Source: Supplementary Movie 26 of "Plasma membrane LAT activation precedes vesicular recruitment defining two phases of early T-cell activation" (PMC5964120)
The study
LAT, an adapter needed for T-cell receptor signalling, is found both at the plasma membrane and in intracellular vesicles. The authors film both pools in live Jurkat T cells to ask what each contributes to activation.

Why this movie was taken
It is cited as an example of vesicle behaviour away from the synapse (the activated surface) at later times. Jurkat cells express LAT-neon green (green) and Halo-VAMP7 (red, a vesicle marker). Cells in this series were dropped on coverslips coated with anti-CD3 antibody, which stimulates the receptor, and imaged by lattice light sheet microscopy from about 5 min after stimulation. One panel, apparently a side view. A small sphere marks the tracked vesicle; the line is its track, in related movies coloured from blue (earliest) to red (latest). The printed clock runs from 00:00:00 to 00:02:43, read as h:min:s. The view changes: scale bar 3 µm in the first frame, 2 µm in the last. The movie's own detailed legend was not available.

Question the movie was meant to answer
How does the tracked VAMP7 vesicle move and behave over time, and how do its red and green signals change?

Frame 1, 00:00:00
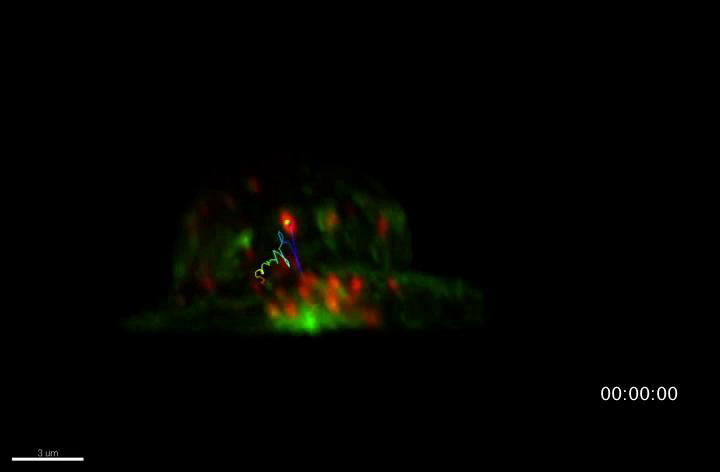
This is a Jurkat T cell activated from below. Its receptors engage anti-CD3 on the coverslip, and kinases, chiefly ZAP-70, phosphorylate LAT, which then recruits partners such as Grb2 and PLCγ1. LAT occupies both the plasma membrane and an internal vesicle pool; VAMP7 is a vesicular SNARE that, in earlier work, helps LAT vesicles fuse at the synapse. In activated T cells the centrosome usually moves toward the synapse, so microtubule motors can carry vesicles to or from it. The movie asks what one VAMP7 vesicle does away from that surface, and whether it carries LAT.

The cell is already spread and polarised, with thin LAT-positive margins flanking a domed body. LAT is concentrated at the centre of the contact, and VAMP7 vesicles crowd within about 2 µm above it, some overlapping LAT, probably around a docked centrosome that is not labelled here. The tracked vesicle lies apart, roughly 4 µm above the coverslip, strong in VAMP7 with little obvious LAT; the spot at its centre is probably the tracking sphere, so cargo cannot be judged there. Its path, drawn in advance, combines a long straight run with later short zigzags, suggesting motor-driven transport and then more confined motion, without reaching the synapse in this view.

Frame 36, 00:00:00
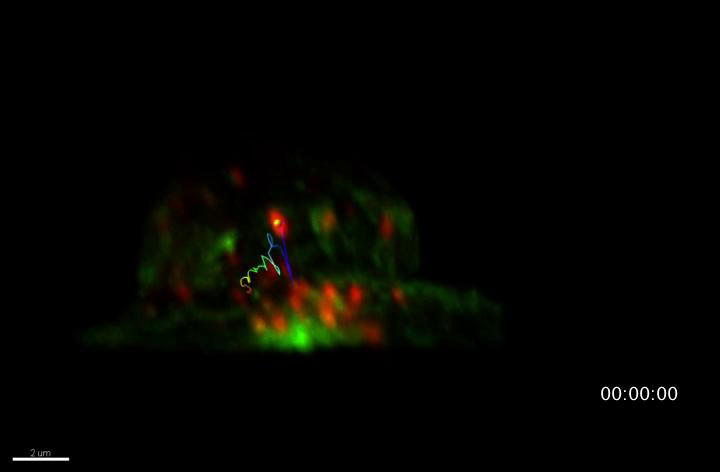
The cell does not change over this interval: the clock stays at zero while the view enlarges, so the apparent widening of the cell is not spreading and no vesicle has moved.

The closer view does show that the internal pool is mixed. The tracked vesicle is rich in VAMP7 with no clear LAT around its rim. At a similar height, a neighbouring structure carries both signals, and another is mostly LAT. These may be different endosomal or recycling compartments, although overlap in a side view could also come from objects at different depths.

The vesicle sits at the upper end of the earliest stretch of its track. Its first run should therefore take it about 2 µm down to the upper edge of the VAMP7 cluster, before it turns back. That would fit dynein pulling it toward a centrosome near the synapse, then a switch to kinesin, but neither motor nor microtubules are labelled.

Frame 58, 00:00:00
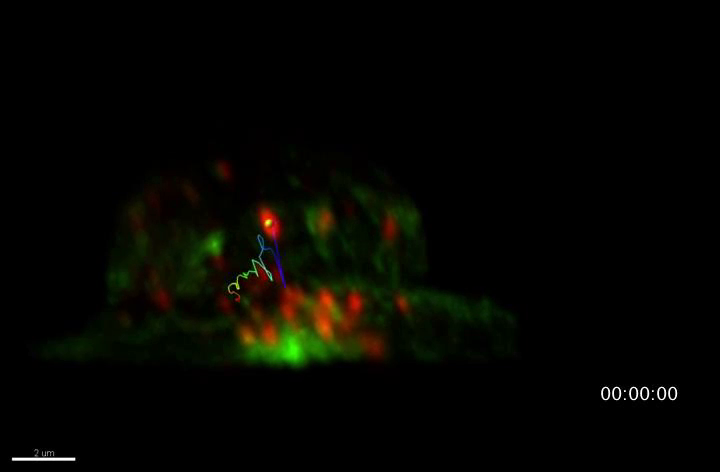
The cell is still held at its first time point: the clock reads zero, and the LAT-rich contact, the VAMP7 cluster above it and the scattered upper vesicles keep their relative positions while the view enlarges. Nothing here reports transport, fusion or a change in cargo. The tracked vesicle remains about 4 µm above the coverslip, its rim strong in VAMP7 without clear LAT.

The enlarged path does refine one earlier reading. After the rapid-looking down-and-back excursion, the later zigzags are not simply confined: they carry the vesicle about 2 µm down and sideways, to the flank of the VAMP7 cluster and still nearly 2 µm above the synapse. Short reversals with net drift would fit opposing motors sharing one vesicle, or repeated detachment and rebinding to microtubules; slow movement of the surrounding cytoplasm could also contribute. Speeds, and any gain or loss of LAT, must wait until the clock runs.

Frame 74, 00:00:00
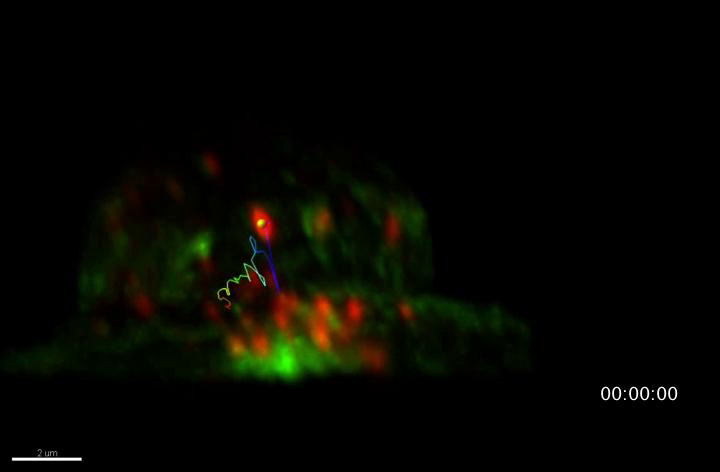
The cell is still at its first time point, with the clock at zero, so there is no transport, fusion or change in cargo to explain. The LAT-rich contact, the VAMP7 cluster and the upper vesicles only enlarge together. The tracked vesicle sits about 4.3 µm above the coverslip.

The closer view adds one caution about vesicle form and cargo. The tracked vesicle looks drawn out along the cell's height, but so do many of the other VAMP7 structures, so this probably reflects blur along one axis rather than a membrane tubule being pulled by motors. The same blur could mix signals at the base of the cluster, where VAMP7 meets the LAT-rich contact. Overlap there could mean LAT-carrying vesicles close to the membrane, but it does not show docking or delivery.

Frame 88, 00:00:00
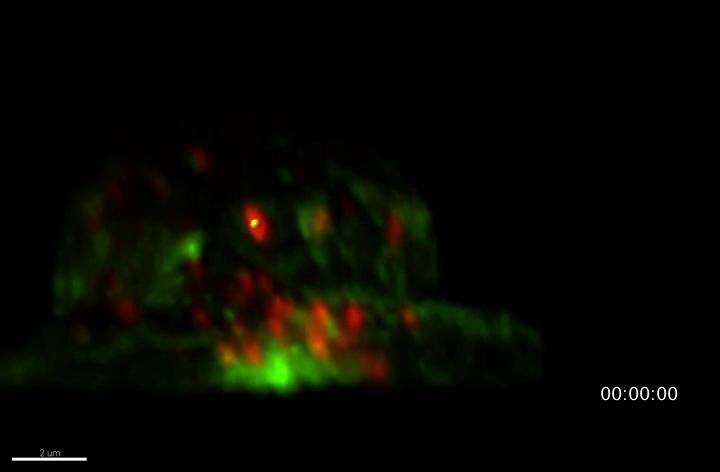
The cell is still at its first time point, so no vesicle has moved, fused or changed cargo. Only the drawn path has been removed, probably so that it can build up as the clock runs.

Without the line, at least two dimmer VAMP7 structures show more clearly about 1.5 to 2 µm below the tracked vesicle, between it and the main cluster and with little LAT. They were there before, partly covered by the path. The VAMP7 pool therefore thins out upward rather than ending sharply, as might be expected if vesicles travel to and from a centrosome near the synapse, though one time point cannot show traffic. The tracked vesicle's later route crosses this populated zone, so passing close to these neighbours could look like fusion, or like a gain in VAMP7, when the vesicles merely overlap. Its exposed rim remains strong in VAMP7 without clear LAT, which gives the starting point for judging any change.

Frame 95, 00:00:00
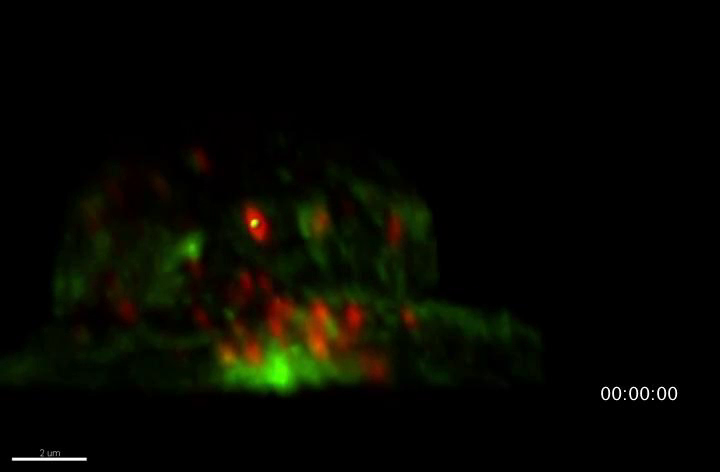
The cell is still held at its first time point: the clock reads zero and neither the vesicles nor the LAT-rich contact has moved or changed in signal, so this interval says nothing about transport, fusion or cargo. The tracked vesicle remains about 4.3 µm above the coverslip, with VAMP7 around its rim and no clear LAT.

The still view does refine the earlier reading of its neighbour at similar height. The LAT-rich and VAMP7-rich parts lie mostly side by side, roughly 0.3 to 0.4 µm apart, with only partial overlap. A LAT streak likewise flanks one of the large VAMP7 structures in the cluster. These could be separate compartments touching, or domains of one endosome that sort the two proteins apart. At a spacing close to the resolution limit, one time point cannot decide; structures that travel together once the clock runs would favour a physical link.

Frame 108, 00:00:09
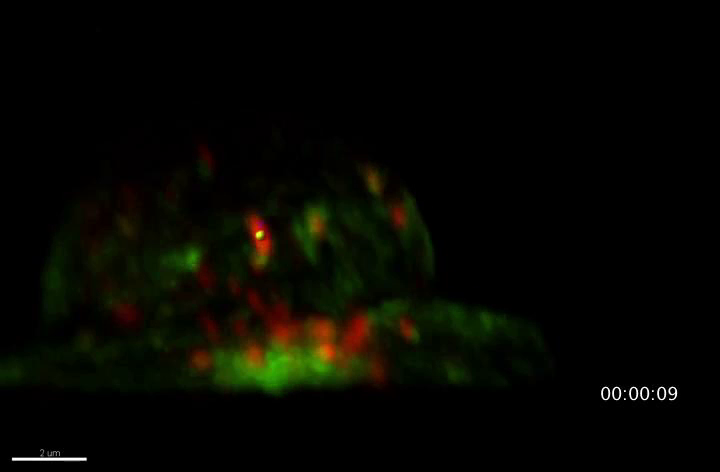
Over these first 9 s of running clock, the tracked vesicle barely travels, sinking only about 0.3 µm toward the synapse, almost all of it after 3 s. That is far slower than sustained motor transport and fits tethering, opposing motors or cytoplasmic drift; the long run has not begun.

LAT now appears at the vesicle's lower end: a faint mixed tip is present by 3 s and becomes a distinct LAT-containing patch by 9 s, while the main body stays VAMP7-rich. This could be a LAT-bearing domain or tubule, or a separate LAT vesicle touching or passing; fusion is not shown.

Below it, a small VAMP7 vesicle appears to descend toward the cluster at roughly 0.2 µm/s, if it is the same object at 3 s intervals. The mixed neighbour's two signals stay together, but it hardly moves, so this tests a physical link only weakly. LAT at the contact becomes less peaked, perhaps redistributing within the membrane or out of this view.

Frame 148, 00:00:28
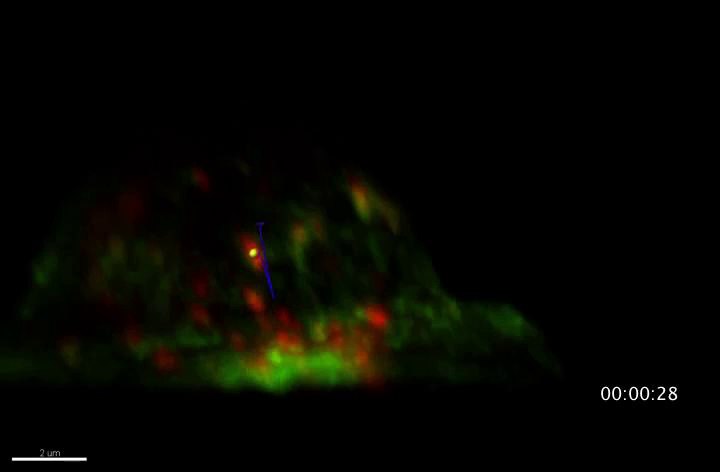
The tracked vesicle makes its long run toward the synapse and reverses. From 9 to 12 s it drops about 1 µm, then a further 0.7 µm by 16 s, to roughly 2.3 µm above the coverslip; by 19 s it is already climbing. It recovers about 1.2 µm by 25 s, then pauses without delivering cargo. The run down, at 0.2 to 0.3 µm/s, and the slower return, at 0.1 to 0.2 µm/s, would fit dynein followed by kinesin. However, the mixed neighbour dips and partly recovers in step, and the dome slumps and broadens, so shared cytoskeletal or cytoplasmic movement may contribute.

The vesicle is drawn out at 12 s, then becomes shorter, and its VAMP7 rim loses roughly a third of its signal while VAMP7 in the whole cell falls only about a tenth, so bleaching alone does not explain it. LAT is at its lower tip again at 16 s and flanks it most strongly at 22 s, in strands toward the mixed neighbour and a VAMP7 vesicle with some LAT beside it, then weakens. That vesicle descends about 0.5 µm from 25 to 28 s while the tracked vesicle stalls. Membrane may have divided or been exchanged here, or the vesicles may simply have passed. The mixed neighbour's LAT and VAMP7 stay together as it moves, which favours a physical link.

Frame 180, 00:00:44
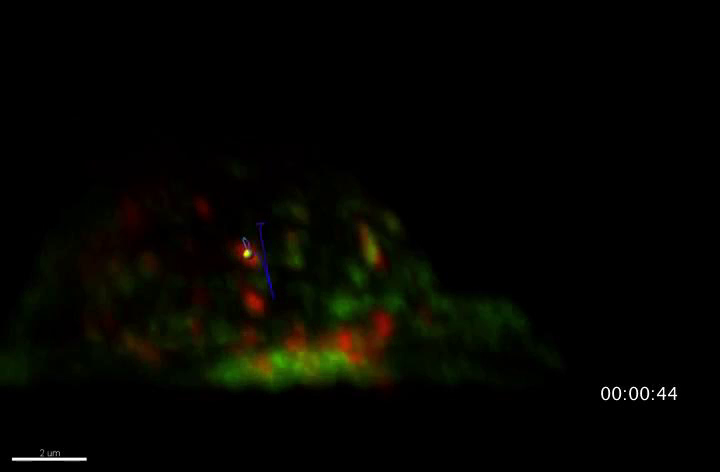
The tracked vesicle has switched from long-range transport to local back-and-forth movement. It hardly shifts until 32 s, climbs about 0.5 µm by 38 s, then drops back by 44 s, ending roughly 3.4 µm above the coverslip with almost no net change in height. Its visible rim stays VAMP7-rich without clear LAT, so it shows no sign of gaining LAT or delivering it.

The VAMP7 vesicle below moves the opposite way, descending until 32 s and, if it is the same object, rising about 0.3 µm between 38 and 44 s. Such opposed movement weakens bulk cytoplasmic flow as the explanation here. Opposing motors, or detachment and rebinding to microtubules, probably fit better.

Near the far shoulder of the dome, a mixed structure appears to drop nearly 2 µm by 35 s. At 38 s LAT lies between VAMP7-rich ends in a drawn-out profile, which is shorter by 44 s. This could be a stretched endosome or separate vesicles briefly aligned.

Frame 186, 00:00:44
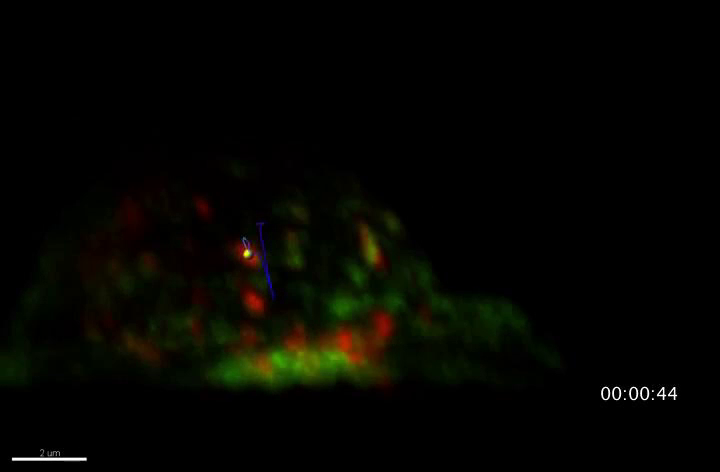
The cell is paused at one time point here: the clock stays at 44 s and no vesicle moves or changes in VAMP7 or LAT signal, so this interval adds nothing about speed, fusion or cargo.

The held view does clarify the tracked vesicle's route. Its run toward the synapse and its return lie almost on the same line for about 1 µm before the return veers sideways into the small loop, roughly 0.4 µm tall, where the vesicle now sits. Retracing a line would fit opposing motors working along one microtubule or bundle, and the sideways step could be a switch to another track. Side-view projection and the shared dipping of the dome noted earlier could also bring the two legs together.

The VAMP7 vesicle below is now about 1.3 µm away, with a VAMP7-poor gap between them. This fits the earlier close approach having been a passing contact, though separation after fission would look the same.

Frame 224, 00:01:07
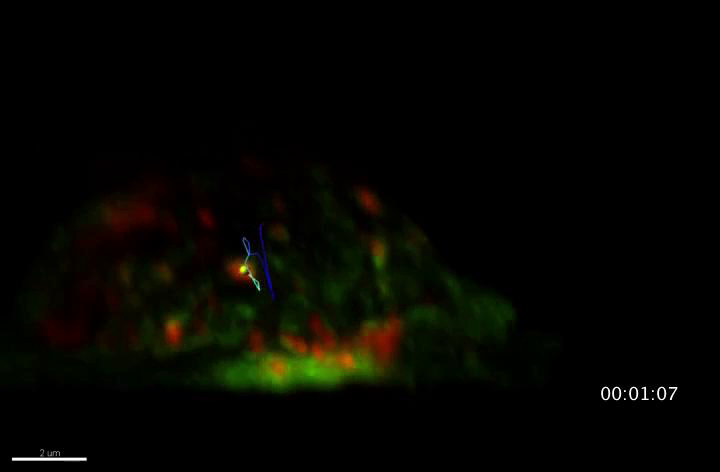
The tracked vesicle makes another short trip toward the synapse and turns back, touching a neighbour and taking up a LAT-rich partner on the way. It sinks about 0.6 µm by 51 s, then 0.3 µm more to roughly 2.5 µm above the coverslip at 57 s, and by 67 s has climbed back about 0.5 µm. Shoulder structures do not sink with it, so local motor switching or tethering fits better than whole-cell flow.

A bridge to the VAMP7 vesicle below appears twice. At 48 s that vesicle stretches up to the tracked one as a continuous VAMP7 strand with LAT near its lower end; at 51 s a gap separates them. At 54 s a LAT streak lies beside the lower vesicle, at 57 s a mixed bridge joins the two again, and by 60 s it is gone and the lower vesicle, now entering the cluster, overlaps LAT more. This could be a transient tubule or tether transferring membrane, or a LAT vesicle passing between them, and it makes my simple passing-contact reading less secure.

From 51 to 64 s LAT also flanks the tracked vesicle's upper side and moves with it. At 67 s the signal is weaker but overlaps the VAMP7 body itself, so LAT stays associated for well over 10 s, as cargo or as an attached or overlapping vesicle.

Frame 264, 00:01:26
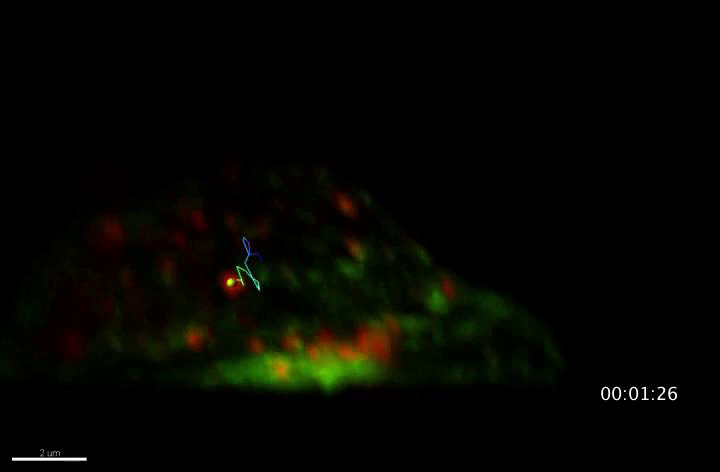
The tracked vesicle stays in its short-step phase, working sideways and down instead of making another long run. It shifts about 0.2 µm sideways by 70 s, drops roughly 0.5 µm by 73 s, recovers about 0.15 µm by 76 s and then holds its height, ending near 2.7 µm above the coverslip, well short of the synapse. The one quick step, approaching 0.2 µm/s, would fit a brief motor run; the rest is slow enough for opposing motors or tethering. Vesicles high on the dome drift the same way sideways by about 0.6 µm, however, so much of the sideways shift is probably shared cell movement.

The LAT that overlapped the vesicle is still weakly present at 70 s and is gone by 76 s, while VAMP7 remains. LAT may have been sorted away, or a LAT vesicle may have parted from it or left this view. The VAMP7 rim looks rounder from 76 s and briefly a little brighter, but by 86 s it is no brighter than before, so there is no sign of a lasting VAMP7 gain or merger. No bridge reappears.

Near the contact, a mixed vesicle moves about 0.6 µm toward the cluster, mostly after 80 s. The cell's far LAT-bearing margin flattens outward, suggesting continued spreading.

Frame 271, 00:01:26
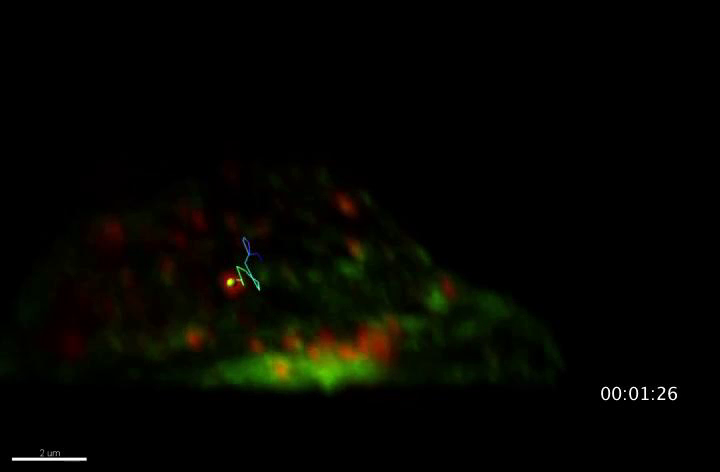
The cell is paused again, with the clock at 1 min 26 s. Neither the vesicles nor the LAT-rich contact changes position or signal, so this interval says nothing new about transport, fusion or cargo. The tracked vesicle remains about 2.7 µm above the coverslip, with a round VAMP7 rim and no clear LAT outside the tracking sphere.

The held view does show how differently placed the VAMP7 compartments are. One VAMP7-containing spot lies inside the LAT-rich contact, within about 0.5 µm of its base, where it overlaps LAT strongly. It could be a vesicle close to the synaptic membrane, but the overlap may simply be membrane LAT projected or blurred across it, and no fusion is shown. The tracked vesicle is separated from the VAMP7 cluster by more than 1 µm containing only faint VAMP7 signal, so it is not docked there and no bridge to it is visible.

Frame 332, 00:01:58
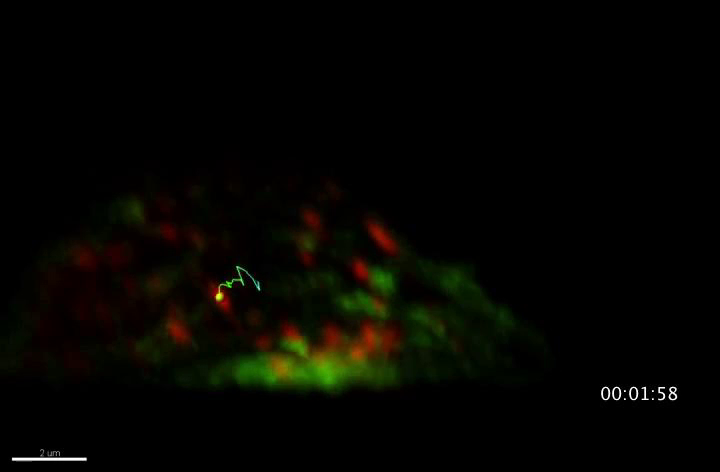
The tracked vesicle remains in its slow phase. It drifts about 0.3 µm sideways by 108 s, then sinks 0.3 µm, mostly after 112 s, to roughly 2.3 µm above the coverslip. Its VAMP7 body becomes drawn out toward the cluster, without clear LAT or a visible bridge. Vesicles high on the dome shift the same way by up to about 1 µm while the contact holds its place, so the sideways part is probably the cell body moving over an anchored synapse. The far margin also draws in about 0.4 µm, so my suggestion of continued spreading does not hold.

Other vesicles are more mobile. From 108 to 118 s, a VAMP7 vesicle appears to leave the cluster and rise about 1.3 µm, ending beside a LAT patch, which would fit kinesin-driven transport away from the centrosome.

Just above the contact, a mixed structure resolves into VAMP7 above and LAT below, the LAT reaching the contact. This could be sorting before delivery, or simply rotation or separate vesicles; fusion is not shown.

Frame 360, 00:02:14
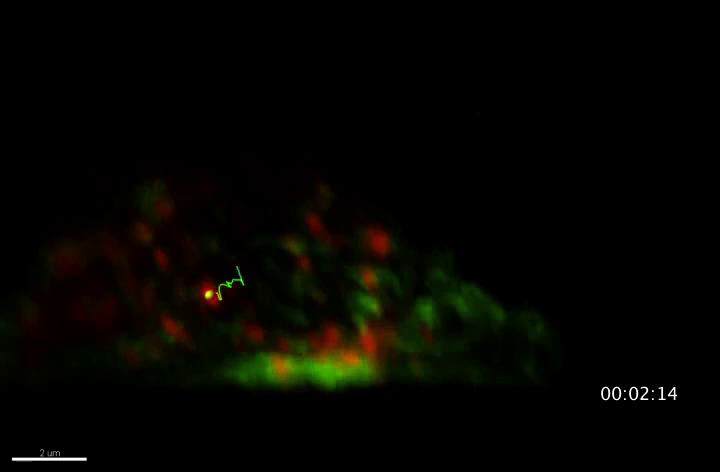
The tracked vesicle leaves its slow descent and steps sideways, without delivering cargo. It holds its height to 124 s, rises about 0.2 µm by 128 s, then shifts 0.2 to 0.3 µm sideways, ending near 2.4 µm above the coverslip. VAMP7 vesicles beside it and on the opposite shoulder do not share that step, so motor switching or tethering fits better here than cell-body drift. Its VAMP7 body becomes more compact, with no clear LAT outside the sphere.

The VAMP7 vesicle that rose earlier touches a LAT patch that brightens at 121 s. VAMP7 then lies below LAT at 124 to 128 s, but above it at 134 s, with LAT stretching toward the cluster. A rotating pair, a deforming endosome or exchanged partners could explain this.

The LAT streak above the contact persists to 128 s but has largely gone by 134 s, along with its VAMP7 cap. Delivery is possible, but the contact shows no matching local LAT increase, so movement out of view is equally likely.

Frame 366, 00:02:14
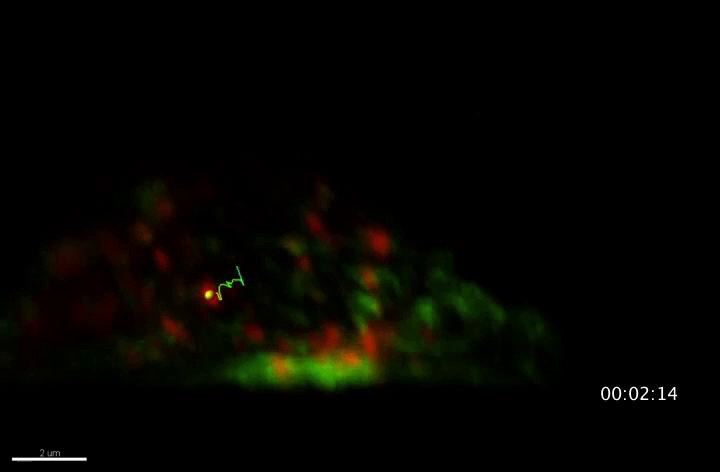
The cell is paused again at 2 min 14 s: no vesicle moves and neither VAMP7 nor LAT changes, so this interval says nothing new about transport, fusion or cargo.

The held view does show how isolated the tracked vesicle has become. Its nearest distinct VAMP7 neighbours in this projection are about 1.3 to 1.6 µm away, with no bridge to them and no clear LAT around its rim. Contact or exchange with another bright vesicle is therefore unlikely at this moment, which makes this a cleaner reading of its cargo than when neighbours overlapped it, although the tracking sphere still hides its centre.

The path now drawn covers only about the last minute, the recent slow phase. Over that stretch the vesicle has gained roughly 0.7 µm sideways and 0.8 µm toward the synapse, through small reversals. Part of the sideways gain probably reflects the cell-body drift noted earlier, so it cannot all be credited to motors.

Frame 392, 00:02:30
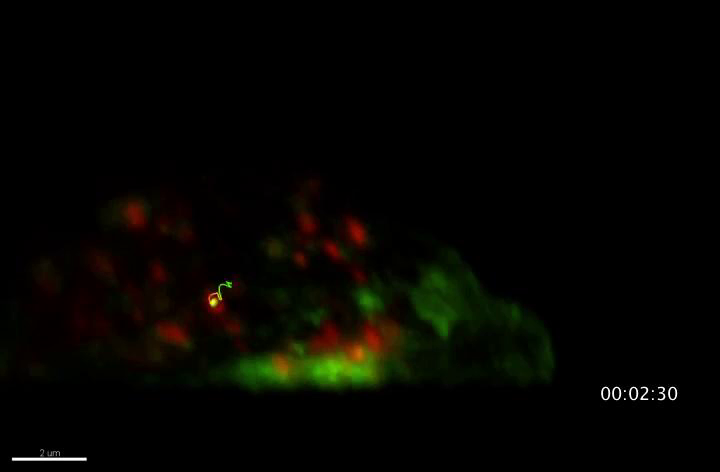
The tracked vesicle continues its local, reversing movement. It stays near its previous height until about 137 s, then sinks roughly 0.2 µm by 144 s and edges back along its earlier sideways step, closing a small loop about 2.1 µm above the coverslip. Tethering or opposing motors still fit. Its rim keeps VAMP7 without clear LAT. A bright VAMP7 vesicle appears about 1 µm away at 137 s and approaches to about 0.65 µm by 144 s, when VAMP7 signal runs continuously between the two. It then dims and lies slightly farther off, so the vesicles may touch or be tethered, but no merger is visible.

The mixed pair on the opposite shoulder changes more. Its VAMP7 part moves up and away from LAT by 137 s, a thin VAMP7 process about 1.5 to 2 µm long reaches back to LAT at 140 s, and two VAMP7 bodies lie along that line from 144 s. A motor-pulled tubule dividing and sorting VAMP7 from LAT could explain this; aligned separate vesicles remain possible.

At the far margin, scattered LAT structures gather into a broad patch, probably a surface fold.

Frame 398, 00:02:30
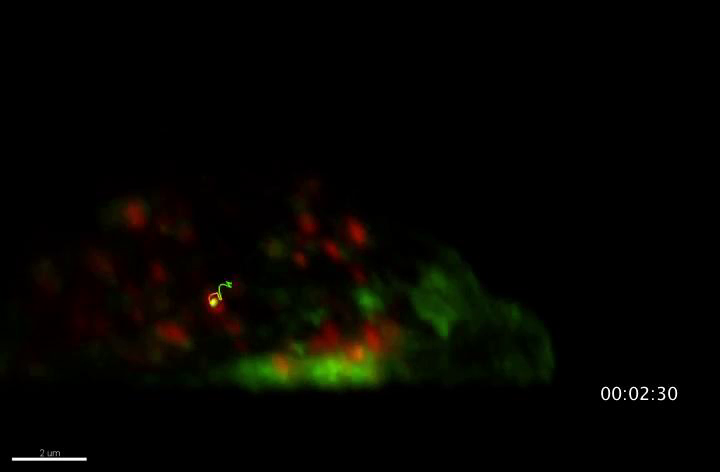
The cell is paused again at 2 min 30 s: no vesicle moves and neither VAMP7 nor LAT changes, so this interval says nothing new about transport, fusion or cargo.

The held view does place the tracked vesicle in a local arrangement. Its VAMP7 rim is strongest on the synapse-facing side, with no clear LAT outside the sphere. Beyond it, the dim VAMP7 neighbour about 0.9 µm away and a still fainter VAMP7 spot about 1.3 to 1.4 µm away lie roughly in line, slanting down toward the near edge of the LAT-rich contact. The space before the nearer neighbour is not empty: VAMP7 there stays at more than half the neighbour's own dim signal. A thin VAMP7 tubule with beaded swellings would look like this, as could separate vesicles spaced along one microtubule and blurred together, and chance alignment in a side view remains possible. Whether they later move along that shared line would help test the microtubule idea.

